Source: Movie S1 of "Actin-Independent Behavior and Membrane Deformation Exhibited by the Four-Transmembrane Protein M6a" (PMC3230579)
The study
M6a is a very hydrophobic membrane protein of the proteolipid family, abundant in the nervous system. Earlier work reported that cells over-expressing it make various protrusions. The authors express tagged M6a in cultured cells and examine the shape, make-up and movement of the protrusions, and how M6a itself behaves in the membrane.

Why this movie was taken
It is part of the basic live description of M6a-expressing cells. A cultured COS cell was transfected with M6a fused to GFP at its N-terminus. There is one panel, a single greyscale fluorescence channel; bright signal is GFP-M6a. No drug or antibody treatment is mentioned for this movie. Time-lapse fluorescence in the paper was taken with a CCD camera and a water-immersion lens on an upright microscope. Images are 1 min apart; the printed clock runs from 0 to 120 min (121 frames). No scale bar is visible in the two frames seen and no scale is stated.

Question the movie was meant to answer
How do the thin protrusions of an M6a-expressing cell arise and change over time, and how does this relate to what the cell body and its edge are doing?

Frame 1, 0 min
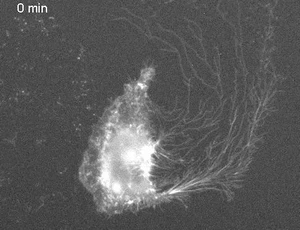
This COS cell is making GFP-tagged M6a, a four-pass membrane protein, so the signal traces its plasma membrane, including processes too thin to see easily otherwise, plus internal pools. The strong signal in the thick cell centre probably combines stacked surface membrane with M6a in the secretory pathway. A crawling cell normally pushes a flat, actin-driven lamella forward, adheres beneath it, and pulls its rear in by contraction; where the rear stays stuck, membrane is drawn out into retraction fibres. Filopodia instead grow outward, driven by actin polymerising at their tips. The movie can tell these apart: do the threads lengthen from their tips, or are they left behind as the edge withdraws?

The cell is already strongly polarised. A thin, ruffled margin spreads on one flank, while the opposite flank is concave and drawn into short spikes that continue into long, branching threads, many gathered into a bundle at one corner. The threads sweep in an arc several times longer than the short spikes around the rest of the edge. I suspect they are a retraction trail recording a turning path, but one frame cannot exclude outgrowth. The scattered spots ahead of the thin margin may be membrane left on the substrate; their origin is unknown.

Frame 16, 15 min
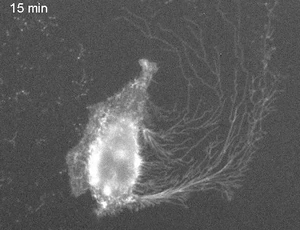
The cell is crawling away from its thread field, and the threads gain length at their cell end. The withdrawing rear moves about as far as the front lobe advances, while the outer branch points and far tips hold nearly still. The bundle at the rear corner now has a longer stretch next to the body, and new fine threads span ground the body has just vacated. This supports retraction fibres over tip-driven filopodia for these new segments: adhesions probably hold the far membrane while contraction pulls the body off it. How the older branches formed is still unseen.

The rear edge changes from jagged to smoothly rounded, over about 8-14 min. A spiky attachment there narrows into a tuft that trails just behind the main body, probably a focus of adhesion giving way late. In front, protrusion becomes concentrated in one thin lobe, presumably driven by actin assembly. The narrow upper process also advances at its tip, so a second, smaller site is protruding at an angle to the main front.

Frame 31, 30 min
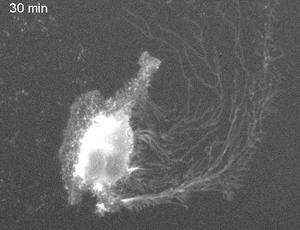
The cell now drives a continuous lamella along most of its leading flank, so the single lobe noted at 15 min was only a passing stage. From about 18 min thin membrane fills in beside the lobe, and by 25 min it forms one broad sheet, probably because actin assembly and new adhesion spread sideways along the edge.

The body follows and its rear withdraws further, again lengthening the main bundle at its cell end while the outer branches stay put. The tuft behind the body narrows to a bright point by 22-25 min; by 28 min that point is gone and its threads lie loose and wavy. This fits a taut connection releasing its tension. Lower on the rear edge another spike sharpens and persists, probably a new stretched anchor.

Two GFP-M6a-poor ovals suggest two nuclei or one lobed nucleus. The membrane-rich region beside them flares and fades between single minutes, often together with the background, so this reports illumination or focus rather than M6a building up. The upper process keeps creeping outward at its tip while its neck thins, so it is a slow protrusion rather than a passive anchor.

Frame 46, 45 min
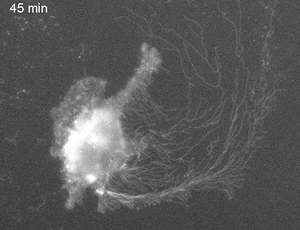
The cell keeps crawling away from its thread field, but protrusion is no longer even: the lamella pushes out along the upper leading flank, while lower down the body has caught up with the margin and little flat sheet remains. The lower end of that sheet stays in place and narrows into a new foot. Nearby, the tail that joined the body to the main bundle narrows to a neck by about 38-42 min, then to a bright knot. The bundle again gains length at that end, and below the knot the older foot is reduced to a fan of fine threads. The rear spike likewise thins into branching threads, as expected if tension drains membrane from a stretched anchor. Focus seems to shift toward the substrate after 35 min, so only threads on newly vacated ground count as new.

Two changes do not fit simple withdrawal. From about 42 min thin membrane spreads from the mid-rear back over the threads, probably local protrusion. In the upper arcs, two neighbouring threads appear to merge into one at about 42 min, so the network can rearrange after it is laid down. The upper process also extends further at its tip, while its inner flank is fringed with fibres.

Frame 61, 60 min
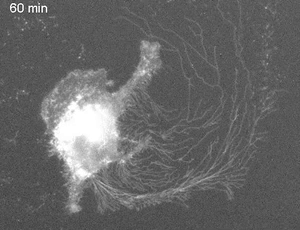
The cell is turning, concentrating its advance on the upper leading flank. The scalloped lamella there fills in by about 55 min and becomes a broad, smooth-edged fan by 60 min. Lower on the same flank the flat margin gives way to short spikes, clear by 58-60 min. They lie roughly where lamella had been, so they are probably retraction fibres from a stalled edge, though short filopodia are not excluded. If so, threads form wherever an edge withdraws, not only at the rear.

The bright knot on the tail is drawn into the lower body by about 55 min, and the bundle beyond it splays into separate threads reaching the new corner. The foot at the lower end of the leading flank keeps its tip nearly in place while narrowing to a stalk, probably becoming the next trailing anchor. The mid-rear membrane I read as local protrusion passes through a loop, then collapses into a spiky arm whose tip barely moves. Any outgrowth was therefore brief.

The far thread field is also changing. Its outermost lattice breaks into dots, mainly at 52-58 min, while nearby threads stay sharp. In the upper arcs a brush of parallel threads draws together into one brighter thread by 52-54 min, probably by zipping side by side.

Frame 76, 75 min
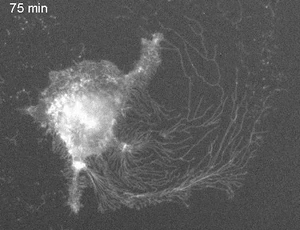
The cell carries its body toward the upper lamella, which advances modestly and fills the notch beside the upper process. A side lobe pushes out of the leading flank by about 68-70 min, then narrows to a pointed, spiky process by 75 min: the margin around it fails while its tip holds or still creeps forward.

The rear is meanwhile pared down to anchors. The mid-rear arm condenses by 68-70 min into a bright knot with threads radiating from it, left behind as the body withdraws. The lower corner is drawn into another knot joining the main bundle to the thinning stalk, whose tip stays put, as expected of a trailing anchor. Fine threads also lengthen along the lower leading flank as the body leaves, favouring retraction fibres there.

Breakage spreads inward through the old threads. A tall outer strand turns wavy at about 63 min and is broken by 66-69 min, while neighbours stay sharp, so focus alone cannot explain it. In the upper arcs one junction shifts sideways between about 62 and 64 min and becomes two three-way joints. This suits thin membrane tubes under tension, slipping free of a holding point, better than stiff bundles, but their fluidity is not measured here.

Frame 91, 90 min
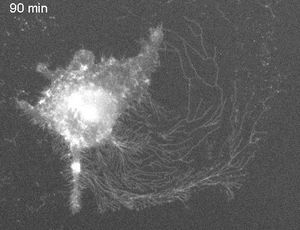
The cell is losing its single front: the smooth upper fan breaks up by about 80-82 min, leaving a knobbed process at one corner. A new rounded lobe swells beside it, mainly after 85 min, and the leading side process, pointed at 75 min, rounds up and then extends again. Actin-driven protrusion has probably split among competing sites. Thin membrane also widens the base of the upper process, spreading over nearby threads as the body shifts that way.

At the rear, the body pulls away from the lower knot, drawing out a neck while the knot and stalk tip barely move. The mid-rear knot instead creeps toward the body and merges with its edge by 90 min, its threads following. I had called it left behind, but it was evidently still connected and retrievable. The main bundle's root splays into separate threads, probably as its anchor yields.

Distant threads become more broken and beaded, as when thin membrane tubes pearl. Such remnants could explain the scattered spots elsewhere.

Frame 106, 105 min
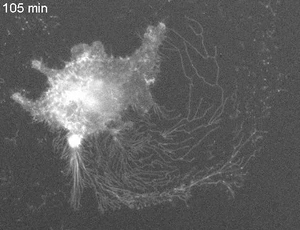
The cell is retrieving its last trailing foot and leaving a thread bundle in its place. The knot creeps toward the body until about 95 min, then moves faster, and by 105 min sits rounded against the lower edge. Behind it the solid, fringed stalk thins by about 98-100 min and resolves into nearly parallel threads, while its far end stays put. This is the clearest case yet of retraction fibres forming: contraction probably draws cytoplasm and spare membrane back while scattered adhesions hold narrow tethers. I treated the knot as an anchor at 90 min; its retrieval shows that the holding sites lie farther out along the stalk.

Protrusion remains divided. A second rounded lobe joins the first from about 98 min, both leading side processes reach slightly farther, and thin membrane beside the upper process spreads over older threads. A small patch also swells among the mid-rear threads after 98 min and appears to join the body by 105 min, probably local protrusion. The outermost threads keep shortening and breaking into dots.

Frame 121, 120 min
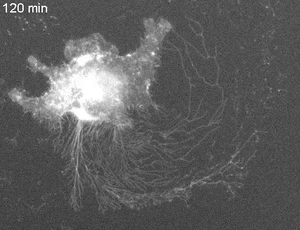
The cell finishes taking its trailing foot into the body. The knot flattens into the rear edge from about 108 min and by 115-120 min spreads as a membrane-rich wedge along a smooth margin. Contraction probably keeps pulling this edge forward: the bundle lengthens substantially at its cell end while its far tips hold. The new stretch is stretched membrane left by withdrawal, with no sign of tip growth.

Protrusion is partly consolidating. The two rounded lobes fuse by 108 min into one sheet, which widens further by 118-120 min, favouring lamella over transient blebs. A bright, persistent band at its base is probably folded or piled-up membrane. The upper process widens into a forked end, while its inner edge becomes concave, as if tensed between adhesions.

Some outer threads lose more segments, but the long upper arcs survive. Over the two hours, thread formation is mostly explained by edge withdrawal, although the oldest branches were already present at the start, so their origin stays unproven.

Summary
This COS cell crawls by extending thin lamellae, probably through actin assembly, while contraction probably pulls its body off adhesions behind. GFP-M6a in the plasma membrane reveals the very thin threads left where the edge withdraws. At 0 min the cell is already polarised, with a large branching thread field behind it. By 30 min a broad lamella leads, and the rear has rounded and lengthened the main bundle at its cell end. By 60 min the cell is turning: protrusion concentrates in an upper fan, and a foot left at the lower end of the leading flank narrows to a stalk. Around 80-90 min the single front breaks into several competing sites. Between 90 and 105 min the cell retrieves the foot's membrane-rich knot, leaving nearly parallel threads. By 120 min the knot has spread into the smooth rear edge and two rounded lobes have fused into one sheet. The upper process extends at its tip throughout. Old threads meanwhile merge, shift or break into dots, the outermost lattice first, from about 52 min.

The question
The movie answers this partly. New threads arise mainly as retraction fibres: they gain length at the cell end while outer tips and most branch points stay nearly fixed. Comparing 0, 30 and 60 min shows this along the rear. The clearest case is the lower stalk between 90 and 120 min, where a solid foot withdraws and leaves threads on the same ground. Threads then splay, slacken, zip together, or shorten and fragment. The oldest branches predate recording, and short spikes along the edge could include filopodia. A companion movie of a COS cell with only a membrane marker shows ruffles and no thread field, but that cell stays in place, so it cannot show what M6a adds to a crawling cell.

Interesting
Outer threads become rows of dots that stay put, from about 52 min onward. The threads may pearl and sever, leaving M6a-containing membrane behind, perhaps also explaining the spots ahead of the cell, some of which are short branched pieces. In other work a sudden tension rise makes pulled membrane tubes swell locally [PMC9950420], and M6a-transfected COS-7 cells release vesicles carrying M6a [PMC5575271]. I am fairly confident of fragmentation, less of mechanism. Faster imaging with a second membrane dye and bleaching of single dots would test continuity.

Most branch points hold position for two hours, but some in the upper arcs rearrange: threads merge at about 42 and 52-54 min, and one junction shifts at 62-64 min. Fixed points may be adhesions; integrins gather at branch points of retraction fibres in other cells [PMC10397319]. Mobile ones may be neighbouring tubes zipping together when a hold fails. I am confident of both behaviours, not the cause. Labelled integrins, electron microscopy of the same cell and laser cutting of one branch could separate these.

The upper process advances onto older threads, and by 90 min thin membrane spreads from its base over others. The cell might reuse its own trail as adhesive ground, though overlap could be chance. Epithelial cells on patterned surfaces do deposit matrix footprints that guide their later path [PMC8257581]. My confidence here is low. Tracking many cells on fresh surfaces and on surfaces carrying trails would test it.

